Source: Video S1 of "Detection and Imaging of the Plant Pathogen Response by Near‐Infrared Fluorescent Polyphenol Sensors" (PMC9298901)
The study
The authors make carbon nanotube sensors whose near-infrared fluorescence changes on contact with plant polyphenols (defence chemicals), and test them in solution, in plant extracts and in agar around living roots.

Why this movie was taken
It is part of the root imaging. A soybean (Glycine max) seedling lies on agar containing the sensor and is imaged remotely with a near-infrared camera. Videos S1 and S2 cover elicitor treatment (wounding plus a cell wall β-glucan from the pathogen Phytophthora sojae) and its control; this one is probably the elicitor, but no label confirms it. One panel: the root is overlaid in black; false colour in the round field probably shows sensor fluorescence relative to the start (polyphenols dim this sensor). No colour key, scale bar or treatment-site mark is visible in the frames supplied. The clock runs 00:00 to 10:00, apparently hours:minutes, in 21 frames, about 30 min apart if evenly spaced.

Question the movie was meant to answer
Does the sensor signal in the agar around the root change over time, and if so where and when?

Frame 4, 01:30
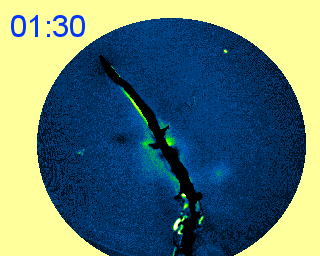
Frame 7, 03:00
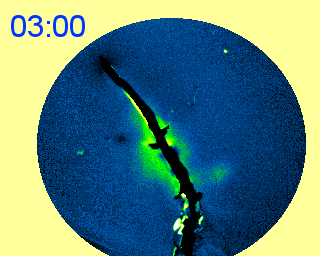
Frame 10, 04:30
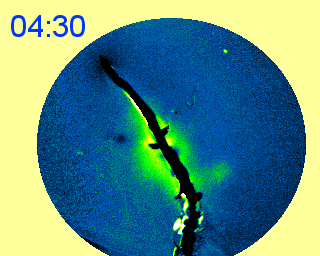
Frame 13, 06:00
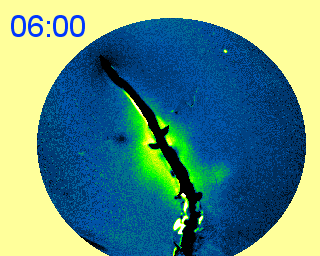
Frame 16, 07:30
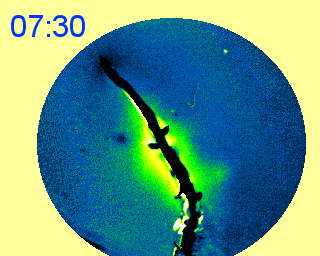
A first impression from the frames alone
One root carries two zones of opposite relative sensor response, a halo along its middle and a deepening deficit around its tip. Frames: from about 01:30 the agar at the tip lags behind the distant field. The deficit becomes a fan-shaped cloud with a longer lobe on one side, while the middle halo strengthens. The field rises overall, and the cloud is graded outward from the tissue. Known: tip exudates differ from those of mature root (mucilage, organic acids, proton flux, reductants), and nanotube fluorescence can respond to pH and reducing compounds. Inference: the tip may release something that acts on the sensor opposite to the phenolics, or may remove whatever drives the field drift. The background predicts only one direction of response. Shading or ordinary behaviour beside a low-release root remains possible, because the companion root's middle stretch also lagged.

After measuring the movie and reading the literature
Agar at one root's tip dims least
In one of three root movies, agar within a few millimetres of a soybean root's tip lost less of its sensor glow over ten hours than the surrounding agar (about 2% less), while agar beside the middle of the same root dimmed strongly; the cause was not tested.

The tests that would name the cause (reference nanotube on this root, oxygen or pH reading, inert object, raw images) are not available, and the effect is clear in only 1 of 3 movies. What follows is a measured description of one root with an untested explanation.

Soybean roots lay in agar loaded with carbon nanotubes that dim on contact with polyphenols. In this movie agar beside the wounded, elicitor-treated middle of the root dims strongly. The first reader saw a zone at the tip behaving the other way. The paper's colour bar puts dark at HIGH fluorescence, so the tip 'deficit' is agar that stays brighter.

Seen: the tip agar stays brighter than the field in 20 of 20 frames after the first. The difference grows from about 6 to 34 display units, roughly 2% of starting signal, most of it in place by five hours. It is graded over several millimetres, with a longer upper-right lobe. An equal-radius ring shows that it is local to the tip.

'Opposite' is relative. At 10 h near-tip agar has lost about 1.3 original grey levels and distant agar about 4. No true rise above the start is shown.

Against a general rule: the probable control's advancing tip has flat agar ahead of it to six hours, then a broad gradient of perhaps 1% that is not clearly tip-centred. In the ratiometric movie the strongest fall is just off the tip, the reverse, though elicitor placement may differ.

Cause, untested: low release alone does not put the tip above distant agar. Prior quenching is disfavoured, because starting brightness recovered from grey-level spacing is slightly high at the tip, not low. Glow from a swelling or rising tip stays close behind: the patch does not clearly widen while it forms, as optics would predict, but the tip's dark area expands mainly after the patch has formed. My best guess, about 35%, is apex chemistry. Oxygen and protons can quench nanotubes reversibly, and tips of another plant show low oxygen and raised pH.

The paper prints the patch in Fig 4d but never mentions or samples it. Fig S14a, captioned 10 h, shows a tip about 28 pixels beyond the movie's 10 h tip; there one flank of the former tip is dark, so the patch was probably temporary.

Verdict: a real, small, unremarked local difference in one root, cause unknown. It is a caution for reading such maps near root tips.

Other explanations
1. Extra light from the root tip (swelling or out-of-plane movement, scattered glow), about 30%. For: tip black area grows 497 to 575 px; the root is bright in NIR; the half-distance is nearly constant for the first 5.5 h, as optics would predict; agar touching the tip was already 2.7 grey levels brighter than a local fit at time 0. Against: the black area rises mainly after 05:30 (515 to 575) while the patch forms mainly before (497 to 515); SV2's bright advancing tip has a sharp edge and no halo to 6 h. Root brightness under the mask is hidden, so not excluded.
2. Uneven drift of sensor, agar or light, about 20%. For: the field drifts everywhere, and SV2 has lagging areas beside its bend and a late broad gradient. Against: the equal-radius ring shows a dip local to the tip.
3. A low-release tip in ordinary behaviour, about 10%. It explains the missing halo, not a signal above distant agar, unless the field fall is diffusing quencher that the tip removes or excludes.
4. Agar already quenched at the tip before time 0, about 5%. Starting brightness recovered from grey-level spacing is 0.5-2.7 counts of about 100 ABOVE a local fit near the tip, not below; the fit could hide a very broad depression.
5. H2O2 or sugars: no appreciable brightening in S13. Unlikely.

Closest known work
Nearest: PMC9298901 (source; opened): same root and data; reports the middle halo, prints the tip patch but does not mention or plot it. What is left as new is only the measurement of that patch in one root.
PMC9313876 (opened at keyword passages): nanotube sensor review; reversible quenching by O2 (DNA coatings) and by protons, brightening by reductants with negatively charged wrappings. Same kind of probe; no root-tip case in the passages read.
PMC12845943 (opened at keyword passages): planar optodes in Celosia; lower O2 and higher pH at root tips. Same tip-versus-older-root contrast; differs in plant, soil, sensor and cadmium stress.
PMC11076728 (abstract only): condensed tannins most concentrated at poplar root tips; tissue rather than exudate, and the opposite expectation for this sensor.
PMC5099295 (title and opening only): thiols brighten DNA-coated nanotubes; not PEG-lipid, not roots.

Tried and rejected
Edge or vignetting effect: rejected by the equal-radius ring. Pre-quenched agar at the tip: no dark patch in reconstructed starting brightness; the reconstruction aliases near the disk's left and right margins, so only the interior was used. Fixed optical width: NOT rejected for a broad glow; the speck stays about 4 px, but the tip patch also shows no clear widening to 05:30. Diffusive widening: not shown in the first 5.5 h. Absolute increase above start: not shown on average. Movie values minus a local quadratic fit were unstable because the patch exceeds the fitting ring; not used. A first SV2 tip profile was contaminated by new root growth and redone with the grown tip excluded; the SV2 mid-root and bend bins returned no data in one or both runs, so the bend is judged from the picture and the basal profile in a check. SV3 was read from its red channel as a monotone proxy.

